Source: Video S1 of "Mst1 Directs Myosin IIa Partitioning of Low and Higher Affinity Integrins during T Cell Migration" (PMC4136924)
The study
The authors work with CD4 T cells purified from mice, either wild type or carrying a mutation in the gene for the kinase Mst1. They ask what Mst1 does in T cell shape, adhesion and movement in response to a chemokine.

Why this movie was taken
It is the first of two wild-type examples, the reference for two matching movies of Mst1-mutant cells. Wild-type CD4 T cells are in a chamber slide coated with ICAM-1, the ligand of the T cell integrin LFA-1, and respond to the chemokine CCL19. The text describes this experiment as live differential interference contrast (DIC) imaging, so the picture is grey-scale, with no fluorescent marker; the light and dark shading is optical relief, not a reporter. It is a single panel of 65 frames, and cells may enter or leave the field. The frame interval and total duration are not given, and no clock or scale bar is visible in the frames supplied.

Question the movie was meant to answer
How do wild-type T cells move on this surface, and how does the shape of each cell, including its front and its rear, change over time?

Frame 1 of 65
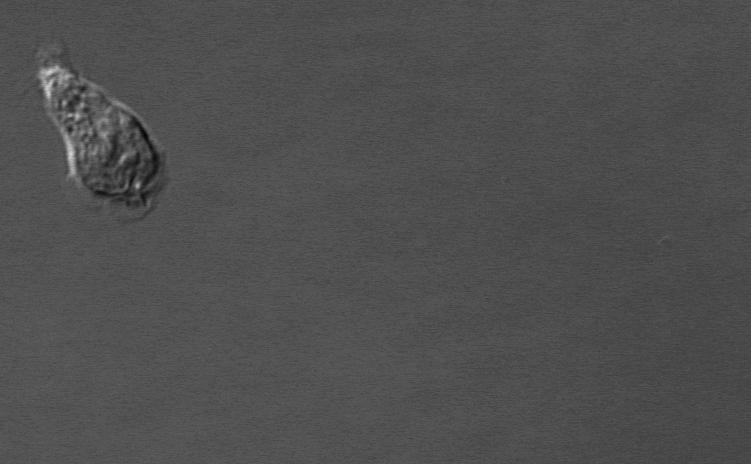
A migrating CD4 T cell works as a polarized machine. CCL19 signals through its receptor CCR7 and, in T cells generally, activates Rap1 and Rac. LFA-1 then grips ICAM-1 on the slide while branched actin pushes out a thin leading lamella. At the back, RhoA-driven myosin II contraction squeezes the cell body forward and gathers organelles into a tail, the uropod, whose adhesions must let go for the cell to advance. Mst1 is known from other work to act downstream of Rap1 with RAPL in controlling LFA-1 and polarity, so this wild-type cell sets the standard for how front extension and rear release should be coordinated.

The one T cell in view is already adherent and polarized, since it is pear-shaped rather than round like a resting lymphocyte. Its broad end carries a thin, ruffled fringe, probably the actin-rich lamella, while its narrow end is granular and steep in relief, as expected of an organelle-packed uropod. The bulky body between them probably holds the nucleus. A faint, flat patch lies beyond the narrow tip, perhaps membrane still stuck to ICAM-1, or else a small protrusion. One still frame cannot show motion, so I am guessing that the broad end leads; displacement will test that.

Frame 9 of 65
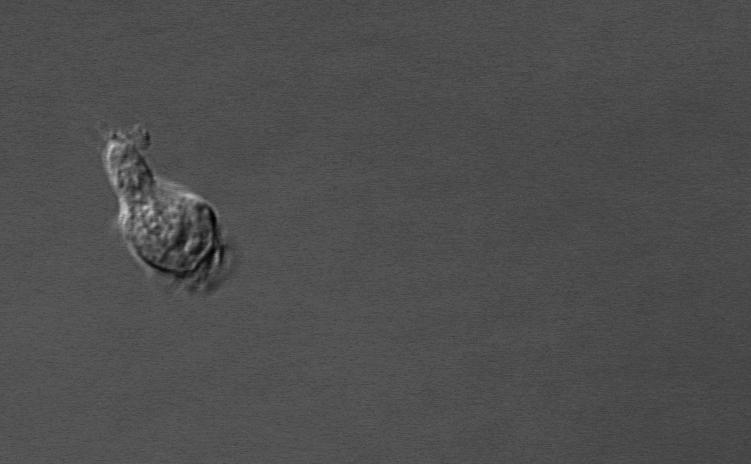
The T cell is crawling with its front and rear coordinated: the broad, ruffled end leads, as I guessed. Both ends advance by about half a cell length, so tail release keeps pace with protrusion and the cell does not become stretched. Its thin fringe is remodelled continually while staying on the leading side, which fits Rac-driven actin renewing the lamella as LFA-1 grips ICAM-1.

The uropod first rounds into a smooth knob. By now a waist separates it from the rounded body, probably where actomyosin squeezes the body and nucleus forward, though a turn or a transient shape change could also contribute. The flat patch behind the tip travels with the cell, so it is not membrane left stuck on the slide as I suggested, but a ruffled uropod appendage. Fine threads trailing from it are probably retraction fibres.

Another cell briefly crosses the far corner severalfold faster, probably drifting or weakly attached rather than crawling.

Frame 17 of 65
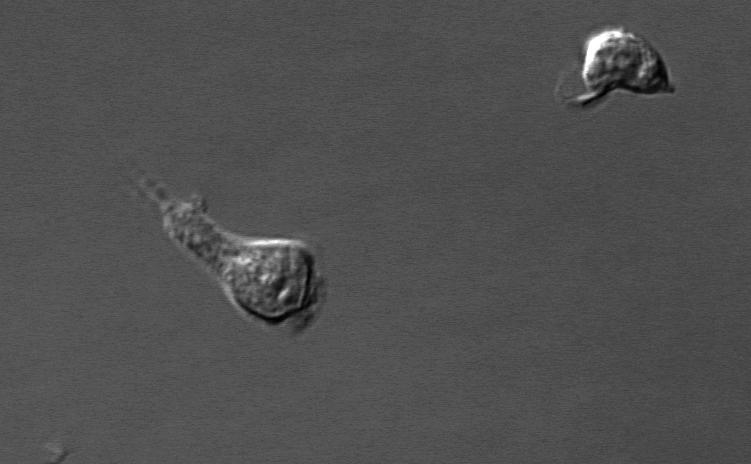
The T cell steers while it keeps crawling: its leading edge swings to one flank, and the body and then the uropod swing into line behind it. The thin fringe shrinks and reforms along the advancing face, so Rac-driven actin is probably being redistributed within one persistent front rather than a new front forming. The cell advances by just over half its length, and its rear lags slightly.

The uropod draws out into a longer, granular tail, and the sharp waist opens into a smooth taper. This favours a turn or transient shape change over the sustained actomyosin constriction I suggested. The knobbly appendage still rides at the uropod tip, while beaded threads lengthen behind it. They are probably retraction fibres, tethers drawn from the last LFA-1–ICAM-1 contacts as the rear peels away.

Another cell, the second T cell, enters several times faster and steep-sided. It carries a short spike at one end and, at the other, a very thin sheet bounded by a fold. The sheet is probably a first lamella touching the ICAM-1, so the cell may have drifted in and be starting to grip.

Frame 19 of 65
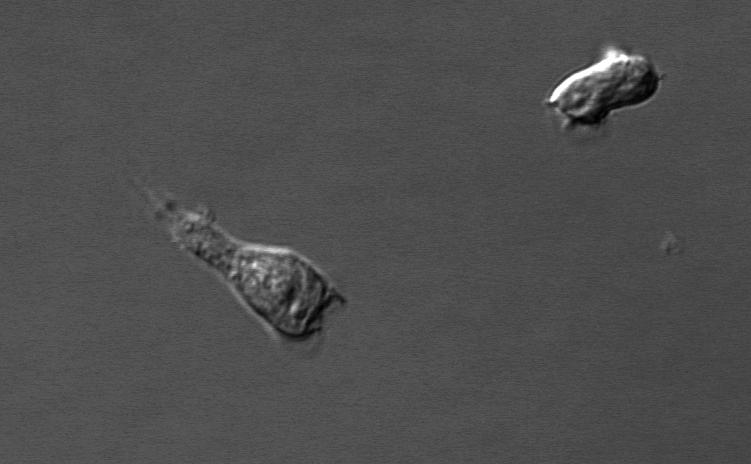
The second T cell grips the ICAM-1 and polarizes. It had entered at most of a cell diameter per frame, but now moves only about a tenth of its length per frame, as expected once LFA-1 holds. The end with the thin spike shifts only slightly, while the opposite end advances and changes the domed body into an elongated one. The body fills the area where the thin sheet lay ahead of it, and a new sheet then fans out along its lower flank. This sequence fits Rac-driven actin extending a membrane that LFA-1 anchors before cytoplasm flows in. A tumbling cell could also seem to lengthen, but the nearly fixed spike end argues against that.

The first T cell keeps crawling, advancing roughly a tenth of its length with the uropod following. Its broad front becomes a wedge with two pointed corners, probably ruffles lifting or folding as protrusion becomes uneven, while a thin sheet persists at one flank. The tail threads stretch back to nearly the same place as the uropod moves on, which supports anchored retraction fibres.

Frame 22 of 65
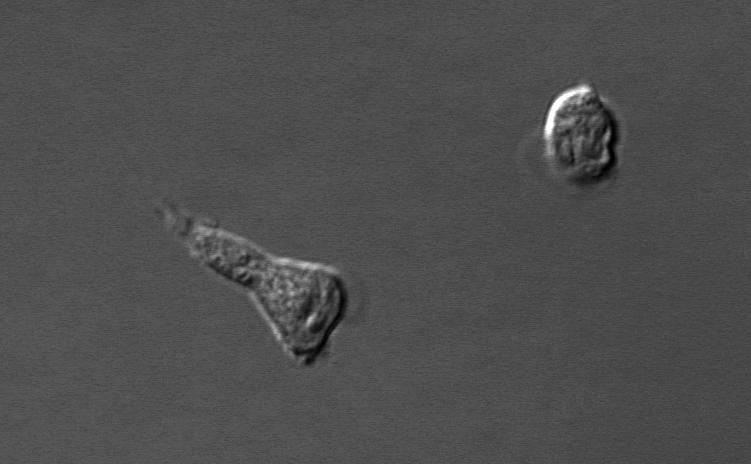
The second T cell gives up its first axis and repolarizes about a quarter turn away. The end that had kept the spike blurs, probably lifting off the ICAM-1, and is drawn into the body, while the cell advances toward the flank where the new sheet had fanned out. It shortens from elongated to a compact oval, and its thin sheet shifts along the advancing side before appearing faintly on the neighbouring flank. Probably LFA-1 contacts at the old rear let go and myosin II pulled it in, while Rac-driven actin had not yet settled on one front. The polarity I described in the last note was therefore transient, though the cell still seems attached.

The first T cell keeps its axis and creeps forward about a tenth of its length. Its front widens into a triangle: one pointed corner smooths away, the other extends, and the thin sheet reappears across the face. Such uneven protrusion could precede a turn. The uropod follows and its threads shorten, probably because the farthest tethers have released.

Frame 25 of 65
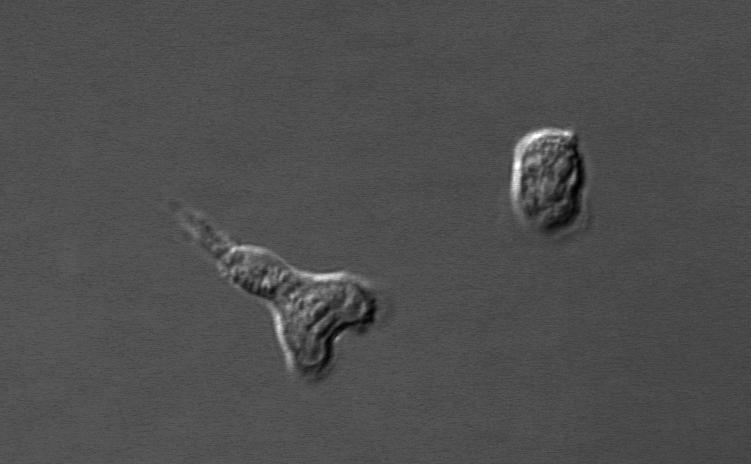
The first T cell is now running two fronts at once. A cleft opens in the middle of its broad face, and the corners on either side grow into lobes, each tipped at times by a ruffle or thin sheet, giving a Y-shaped cell. Rac-driven actin has probably split into two competing zones, with protrusion stalled or membrane pulled in between them. This supports uneven protrusion, but neither lobe has won, so a turn is still undecided. The uropod body keeps advancing while its flat tail lags and draws out, probably held by ICAM-1 contacts that have yet to release. The waist behind the front has sharpened again.

The second T cell travels farther, about half its length, and its axis is becoming clearer. Its thin sheet shifts from one flank to the advancing end, and the body widens and then elongates behind it. A small knob stays on the trailing side throughout, possibly a nascent uropod, suggesting that its rear settled before its front.

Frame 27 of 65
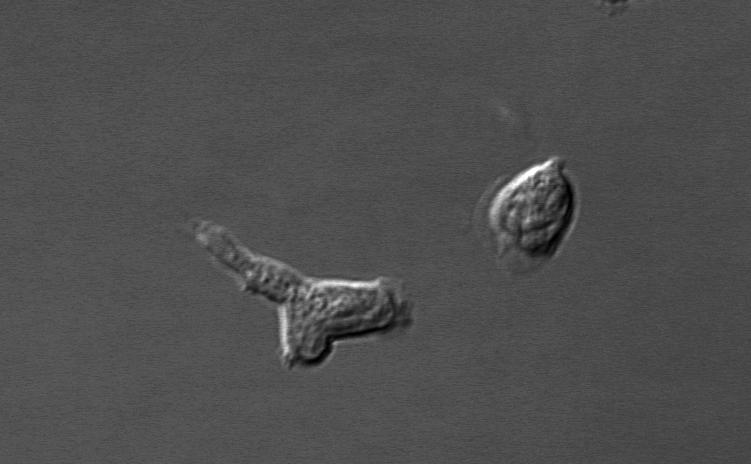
The first T cell is beginning to settle the contest between its two fronts. The lobe nearer the second cell lengthens by about a seventh of the cell's length and keeps renewing a thin, ruffled tip, while the other stalls, loses its fringe and pulls back slightly into a blunt stump. Rac-driven actin is probably concentrating in the growing lobe, with myosin II or membrane tension restraining the loser, so the split now looks like the start of a turn. The uropod region narrows and the flat tail becomes thicker and better defined. Its tip moves forward too, so the tail contacts I thought were holding it have at least partly released.

The second T cell consolidates its new axis, moving about a third of its length. Its thin lamella spreads around the advancing end and one flank, while the rear tapers into the persistent knob. That strengthens the nascent-uropod reading, although the front is still broad rather than focused.

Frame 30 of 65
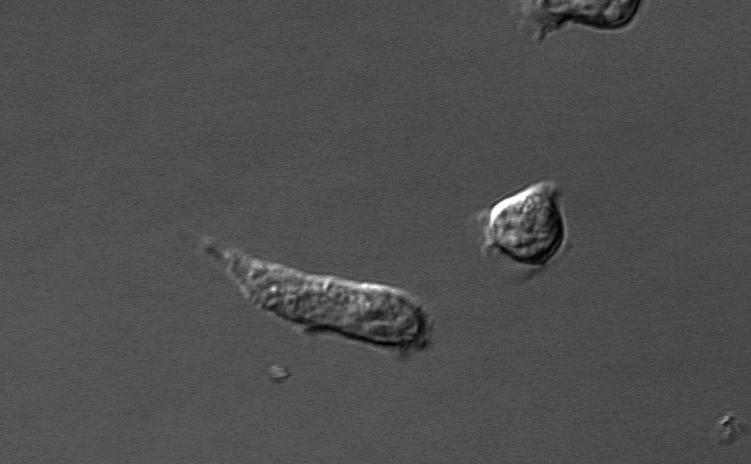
The first T cell has completed its turn and runs on a single front again. The losing lobe shrinks to a pointed corner, then a slight bump, then disappears into a smooth flank, while the winning lobe advances about a tenth of the cell's length behind a ruffled tip. The corner stays sharp and almost in place as it shrinks, so a last LFA-1 contact was probably holding it until myosin II or membrane tension drew it in. The uropod straightens into line, its waist disappears, and the flat tail thins to a short, beaded strand, probably as its contents flow forward.

The second T cell has not consolidated its front as I suggested. Its broad lamella breaks down into small, ragged projections, with only a faint sheet left beside the body. The knobbed rear keeps moving up while the front nearly stalls, so the cell shortens and rounds.

A third cell edges into view. Its ragged fringed edge advances about half a cell diameter while the opposite edge hardly moves, so the fringe probably marks its front, although much of the cell is still out of view.

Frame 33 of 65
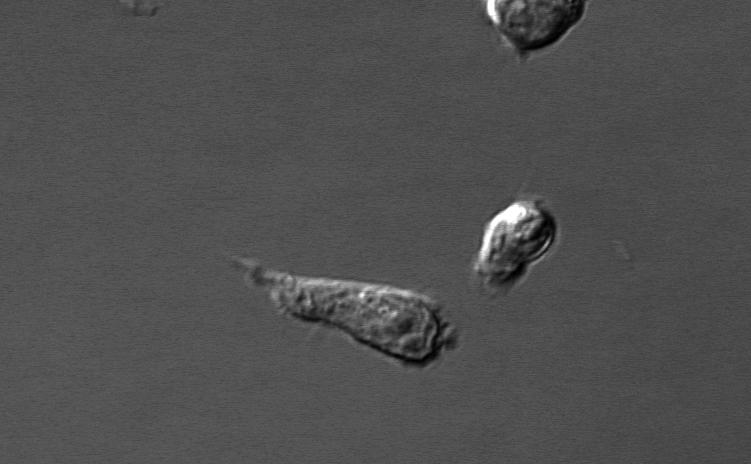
The second T cell rebuilds a focused front after its brief collapse, showing that it had paused rather than lost the ability to polarize. A thin lamella fans out from the flank facing the first cell, opposite the knob. The body then fills much of it, turning the rounded cell into an oval with a notch behind the new lobe. Rac-driven actin probably laid down the sheet and LFA-1 anchored it before cytoplasm flowed in, while the bulky, nucleus-containing part lagged. The rear moves up almost as far as the front, about a fifth of the cell's length, and its knob blurs into a rounded end trailing a fine thread. The rear therefore keeps its side of the cell but is not fixed in place.

The first T cell holds its new single front and advances about an eighth of its length. Its tip passes from a fringe to two sharp folds to a small, ragged ruffle, so actin turnover continues without another split. The front body broadens while the rear narrows, probably as contents move forward, and the tail keeps pace.

The third T cell travels nearly half its diameter toward its fringed side, which supports that side as its front. The fringe then gives way to a rounded outline with one small point.

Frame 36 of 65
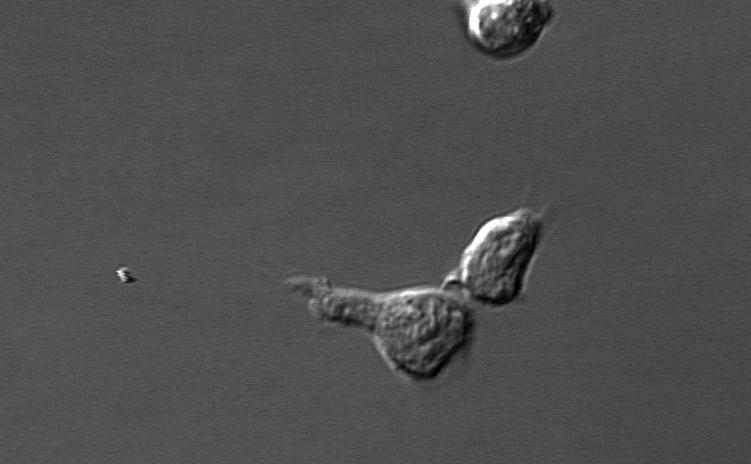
The two crawling T cells have met, and the first compresses from the rear as its front slows. Its tail tip advances about a quarter of the cell's length while its front gains much less, so the cell shortens. Its front bulges into a broad, rounded body and a sharp waist returns ahead of the narrow uropod. Myosin II is probably squeezing contents forward as the last tail adhesions release, leaving a faint thread behind. Before the cells touch, its front briefly flares into two ruffled corners, but both round off, so this split is not sustained.

The second cell fills out its new lobe, losing the notch, and reaches the first cell's flank as its lamella shrinks. Two fine threads trail from its rear, probably retraction fibres. A small rounded loop now bridges the cells, perhaps a bleb or folded membrane from either one; overlap in DIC cannot show whether they adhere, or whether contact caused the rounding.

The third cell loses its small point and stays rounded, with no clear front.

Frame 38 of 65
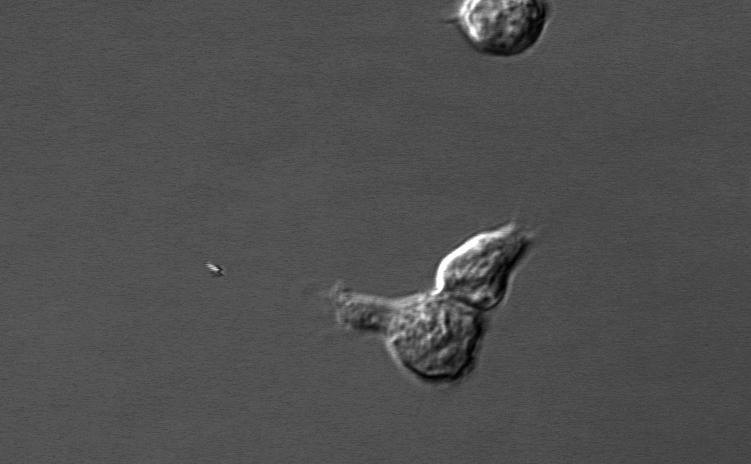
The first T cell keeps shortening from the rear. Its tail advances about a fifth of the cell's length while its rounded front gains less than a tenth. The flat tail strand shrinks to a ragged tuft and the uropod becomes stubbier, so rear contacts are still releasing. Myosin II is probably driving contents into the broad body faster than actin can extend the front, where only a low ruffle remains.

The second T cell presses closer, and a point of contact becomes a broad, curved boundary against the first cell's flank. Its rear tapers into two points, each trailing a fine thread, as expected if the last LFA-1 contacts resist while the body moves forward. The loop between the cells shrinks as this body fills its place, so it was probably the second cell's membrane, though the body could have covered it. The boundary may reflect adhesion, simple crowding or partial overlap.

The third T cell stays round and puts out one thin spike, without a clear front.

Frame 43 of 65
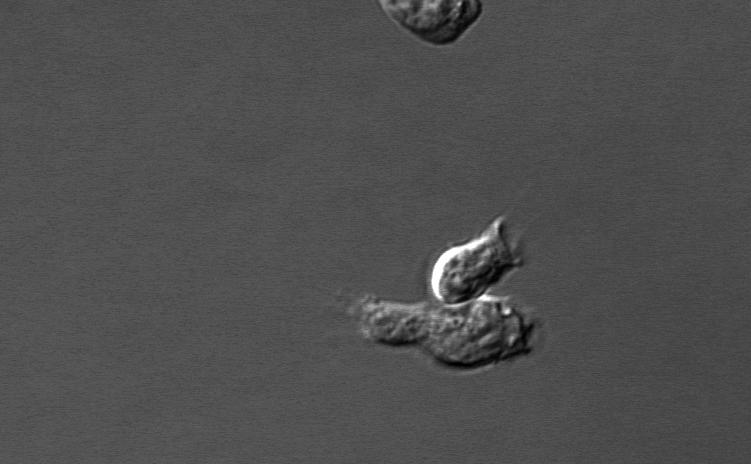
The first T cell turns again, replacing the rounded front with a new one on the flank beside the second cell. A thin sheet appears there while the old front narrows to a point. The sheet then ruffles and the body flows into it, realigning the cell with its uropod. Rac-driven actin probably shifted to the new site. The front gains nearly a third of the cell's length and the tail roughly half that, so the earlier shortening reverses.

The second T cell loses its spread front, rounds into a steep dome, then re-elongates as its contents refill the narrow rear. Its forked tail stays nearly in place, probably held by LFA-1, while the front loses grip. The first cell's sheet may have slid beneath it and lifted it off ICAM-1, but spontaneous front collapse is also possible.

The third T cell polarizes again, toward the side on which it had carried its fringe when it entered. Its spike thickens into a tapered protrusion, the body follows, and the cell moves a little over half its diameter that way. The spike therefore marked its returning front.

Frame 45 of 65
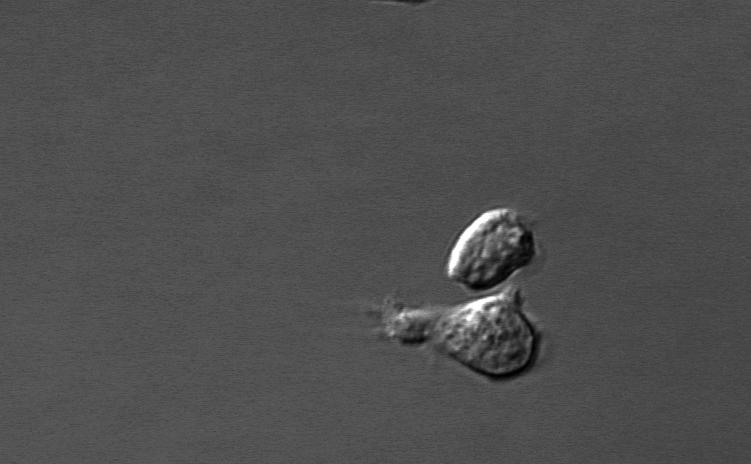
The second T cell backs away from the first, so the contact does not become a lasting attachment. Its body moves about a quarter of its length toward the former forked tail and fills it. Both points become blunt and merge into a rounded end with a faint ragged fringe, while the steep end beside the first cell is drawn along and a clear gap opens. Probably the old rear still held ICAM-1 through LFA-1 while cortical tension pulled in the detached front. This could be passive recoil or the start of a polarity reversal; continued advance with a new lamella would favour reversal.

The first T cell shortens from the rear again: its tail advances about a seventh of its length while its front barely gains. The ruffles smooth into a broad, rounded face, leaving one small ragged point facing the gap, and the uropod narrows behind a sharp waist. Myosin II is probably pushing contents forward while protrusion pauses.

The third T cell almost leaves the field, so its front can no longer be judged.

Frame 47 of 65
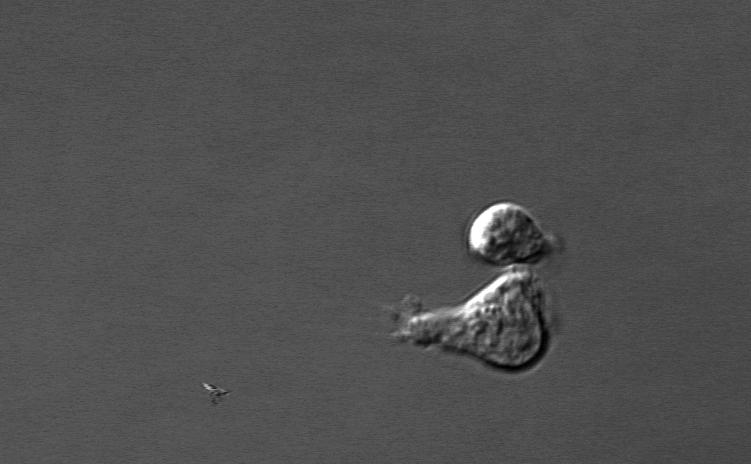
The first T cell resumes protrusion at a corner of its front, and probably starts another turn toward the second cell. The small ragged point facing the gap grows into a lobe, with a notch between it and the older rounded front. The body then fills the notch, giving one broad, triangular front with a faint thin sheet along the advancing face. Rac-driven actin probably restarted at the point before cytoplasm flowed in, so this new split lasts only briefly. Front and tail both advance about a tenth of the cell's length, and the waist opens into a smooth taper, which fits the end of the rear-led squeeze.

The second T cell keeps drawing in its old front and rounds into a steep dome. A faint sheet appears at its former tail side, then narrows to a ragged tuft as the body edges that way. This leans toward polarity reversal, but the weak protrusion and rounding still allow recoil. The first cell's lobe nearly closes the gap; DIC cannot show whether they adhere.

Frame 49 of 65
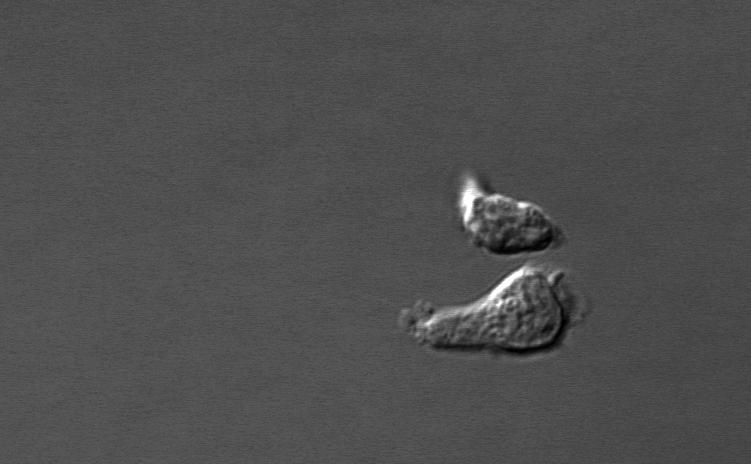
The second T cell probably reverses its polarity, rather than simply recoiling. The steep dome flattens into an elongated, granular body whose end at the former tail creeps outward with a small, faint fringe, while the opposite end draws out into a thick spike. That spike is blurred, so it probably rises off the ICAM-1 above the focal plane, as uropods often do in other crawling T cells. Myosin II could be gathering the detached old front into a new rear while LFA-1 holds the other end. Advance is still slight, however, and a loose flap of lifted membrane could look similar.

The first T cell resolves its broad triangle into a single pear-shaped front. The older rounded side pulls in, and the corner facing the gap folds into two ruffles, then one small knob. A thin sheet spreads along the advancing face, so Rac-driven actin is probably shifting away from that corner. The turn therefore looks modest, carrying the cell alongside its neighbour. Front and tail each advance about a tenth of its length, and the gap reopens, mainly as the second cell draws away.

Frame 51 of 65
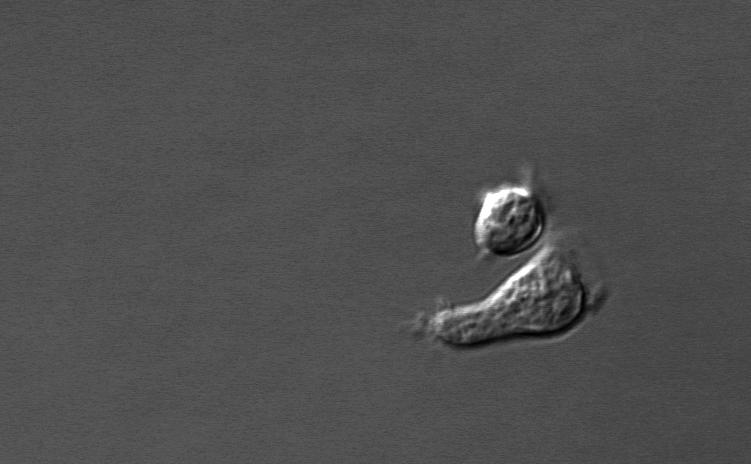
The second T cell abandons the reversal I favoured in the last note and rounds up instead. Its spike shortens into a broad cap and the opposite end loses its fringe and draws in, so the elongated body becomes nearly spherical. LFA-1 contacts have probably weakened while cortical myosin II rounds the cell. The thin, blurred projection on top and small point below could be raised membrane or remaining tethers. The cell barely moves, so it probably still holds the ICAM-1 somewhere, but has no clear front.

The first T cell turns further toward its neighbour. A thin sheet appears at the corner facing the gap, then the body flows into it, pushing that corner forward by about a sixth of the cell's length. Rac-driven actin therefore probably returned to this corner, contrary to my last note. The other front corner keeps only a ragged ruffle, while the tail advances less and the cell lengthens slightly. The new sheet nearly reaches the second cell, so contact could contribute to its rounding, but DIC cannot establish that.

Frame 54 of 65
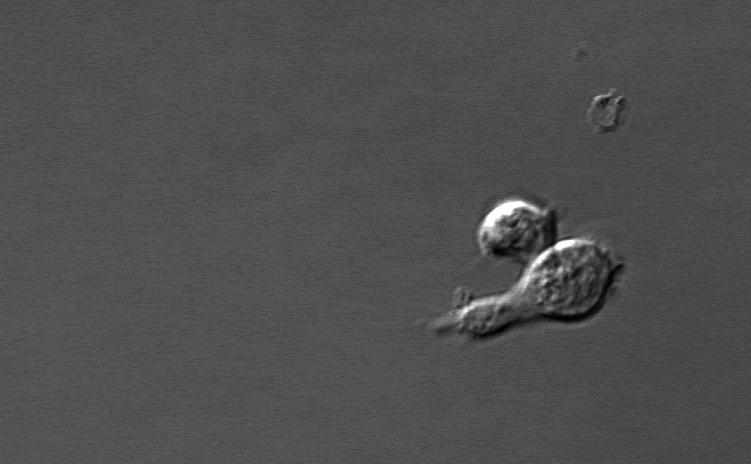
The first T cell completes another cycle of protrusion followed by rear squeeze. It first fills the corner beside its neighbour as a thin sheet spreads across the advancing face. That sheet then folds into a ragged ruffle at the far corner, so Rac-driven actin has probably shifted away from the gap again. The front gains most of its ground early and then nearly stalls, while the tail advances steadily by about a seventh of the cell's length. The body rounds up and a sharp waist returns, as before, probably because myosin II drives contents forward while protrusion pauses. The tail tuft draws out into a straighter strand, as expected of membrane still held by ICAM-1 contacts.

The second T cell stays rounded, but its blurred projections shift around the top and then disappear, so they were probably raised membrane rather than tethers. It bulges slightly toward the first cell, and a dark ridge and small bridge close the gap. This could be a new protrusion or simple overlap; without a clear lamella, it has not repolarized.

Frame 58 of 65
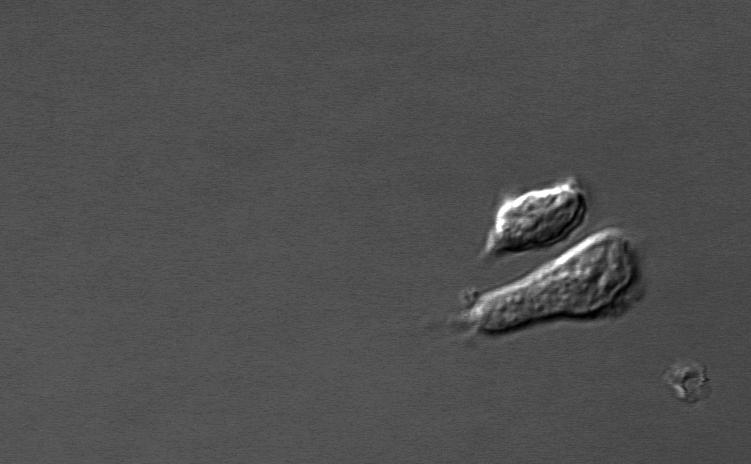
The second T cell repolarizes and now points roughly the same way as the first. It first compacts beside the ridge facing its neighbour, then its body spreads into that space and lengthens over the same axis, with a small ragged ruffle at the advancing end. The ridge was therefore more likely a new protrusion than simple overlap. Its front gains about a third of a cell length while the rear moves little and draws into a point, so LFA-1 has probably regained grip while Rac-driven actin pushes forward. A raised spike at the back shrinks to a corner as the body lengthens. The bridge gives way to a clear gap, so this contact did not last either.

The first T cell resumes protrusion after its squeeze. The waist opens into a long taper as the corner beside its neighbour advances, and the far ruffle shrinks before a new ragged fringe forms along the face. The tail advances about a tenth of the cell's length, slightly less than the front, and its strand breaks up into short threads, probably as ICAM-1 contacts release.

